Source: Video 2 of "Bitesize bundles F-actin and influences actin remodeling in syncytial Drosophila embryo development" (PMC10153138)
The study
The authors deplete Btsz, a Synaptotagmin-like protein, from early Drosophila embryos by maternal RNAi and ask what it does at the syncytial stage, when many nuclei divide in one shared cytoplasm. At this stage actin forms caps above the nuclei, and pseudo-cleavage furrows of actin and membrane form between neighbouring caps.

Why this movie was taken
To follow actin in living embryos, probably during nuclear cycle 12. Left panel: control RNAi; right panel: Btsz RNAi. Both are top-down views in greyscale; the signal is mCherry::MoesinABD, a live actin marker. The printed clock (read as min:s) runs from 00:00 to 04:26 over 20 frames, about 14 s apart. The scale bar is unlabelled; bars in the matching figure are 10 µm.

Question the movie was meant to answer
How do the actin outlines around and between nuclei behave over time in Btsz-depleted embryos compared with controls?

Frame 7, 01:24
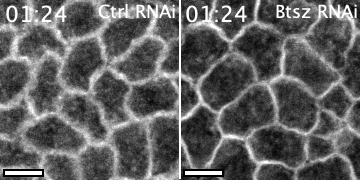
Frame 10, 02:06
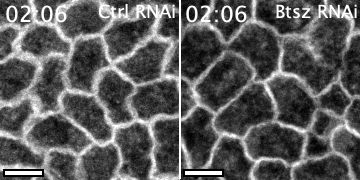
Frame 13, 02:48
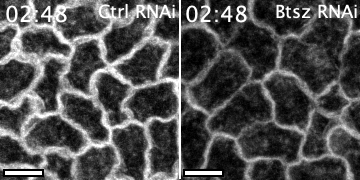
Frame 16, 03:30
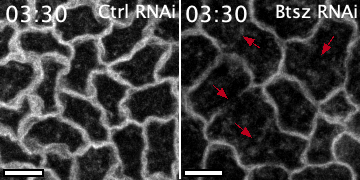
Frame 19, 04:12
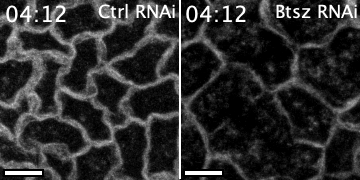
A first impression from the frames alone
Control furrows buckle into hooks and loops without opening, whereas depleted furrows stay smooth. Seen: control borders become wavy by about 01:24 and strongly folded by 03:02–03:58, while depleted borders remain straighter even before losses spread. Known: contour shape reflects the balance of tension, membrane supply and compression. Inference: normal furrows may hold excess membrane or be compressed by neighbours, with Btsz needed for that slack, or the depleted cortex may be pulled taut. Folding under apparent compression without rupture is a clear mechanical difference, though the embryos differ in phase and stretch.

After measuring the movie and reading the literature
Normal furrows fold in mitosis; Btsz effect unsettled
In two normal fly embryos the actin walls between dividing nuclei became more folded as mitosis proceeded, but whether walls lacking the protein Bitesize stay smoother is unsettled: measurements conflict between two embryo pairs, and the authors' own figure and text point the other way.

Pseudo-cleavage furrows are temporary actin-membrane walls that keep neighbouring spindles apart in the syncytial fly embryo. The first reader saw control walls buckle while Btsz-depleted walls stayed smooth, and proposed that Btsz gives slack or that the depleted cortex is taut. The tests that would decide the cause, recoil after cutting and a membrane marker, cannot be run here, and there is no nuclear marker to match phase.

The control half is real. Tracked compartments became less convex in 6 of 6 cases in this movie and 7 of 8 in Supplement 1, and borders bent into hooks and broad bands without opening. Border arc/chord rose from about 1.03 to 1.06-1.08. That is 13 of 14 compartments, but only two embryos.

The depleted half is not settled. In this movie depleted compartments also folded, in 4 of 5. Over a near-matched window, control and depleted maximum falls were 0.034 and 0.043 (p 1.0). Borders differed at matched frames only in frames 17 and 18, uncorrected, when depleted tracing is least reliable. Yet depleted compartments stayed more convex overall, and shifting the clock did not erase this.

Supplement 1 also conflicts with itself. At matched frames 9, 11 and 13 the genotypes did not differ (p 0.55-0.88); at frame 15 they did (p 0.003), when depleted borders had straightened and new caps soon followed. But tracked compartments, which need no clock matching, folded at some time in 8 of 8 controls and only 4 of 9 depleted (p 0.029; median fall 0.070 v 0.017, p 0.008). This supports the reader. Compartments of one embryo are not independent, so the p values are optimistic.

The paper points the other way. Surviving Btsz-depleted furrows are described as more bent than wild type. Fig 2C shows a depleted outline crinkling at 198-330 s while the control is first wavy, then straightens. Fig S2D names two wrinkle types, and control outlines there are irregular too. The authors' claim is largely about depth, so it does not exclude a different in-plane effect.

I conclude that furrow folding is a normal mitotic change, visible in the paper though not measured there. The claimed genotype difference is most likely phase, furrow loss and embryo variation (about 60%), with a true reduction of folding possible but not shown (about 15%). Tension, slack and Btsz mechanism remain untested. One loose end is that cited work describes tension rising into metaphase, just when these outlines fold.

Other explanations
1. Btsz loss reduces in-plane folding, by less slack or a tauter cortex (about 15%). For: Supplement 1 tracked counts, main-movie pooled solidity. Against: main-movie tracked falls equal in a near-matched window, crinkled depleted outline in Fig 2C, authors report more bent furrows. Tension and membrane supply were not measured.
2. Furrow loss and merging stretch the survivors (about 15%; may coexist). For: depleted areas grow and furrows vanish at the arrows. Against: early depleted borders were already slightly, not significantly, straighter at frames 8-9; most tracked depleted compartments in Supplement 1 changed area little.
3. Optical depth: tilted control furrows look broad and looped (about 5% alone). For: double-rimmed wide control bands. Against: whole-compartment folding repeats in a second control. Whether the movie is a slice or a projection is unknown.
4. Btsz loss increases folding, as the authors say (about 5% for in-plane outlines). For: Fig 2C and text. Against: neither movie shows more depleted folding over the whole sequence. Their claim mainly concerns depth, untestable here.

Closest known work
PMC10153138 (source, opened; nearest): same marker, stage and RNAi; shows folded outlines and reports more bent or wavy furrows after depletion. Left as new: only the count and time course of in-plane folding in two controls.
PMC12839969 (MIM, opened by keyword): cites Dey and Rikhy 2020 for junctional tension increasing from interphase to metaphase, and suggests the boundary becomes taut; differs, since that suggests straighter metaphase borders. The 2020 paper was not found by search and not read.
PMC4359736 (dynamin, opened by keyword): furrow extension and membrane supply; passages returned contained nothing on folded outlines.
PMC5786337 (furrow dimensions, search abstract only, not opened): furrow depth kinetics.

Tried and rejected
First watershed tracing oversegmented; replaced by contrast-based merging and a border filter. First Supplement 1 run failed on greyscale frames; redone. Depleted tracing in frames 17-20 is not relied on. My first reading, that the second pair simply removed the contrast, was narrowed when compartment tracking showed a larger control fall there. In the main movie the control advantage vanished when the window was cut to frames 5-16. Clock shifts of 2-5 frames did not remove the pooled main-movie difference. Supplement 1 frames 24-37 were viewed, not measured: thick borders and embryos out of phase.

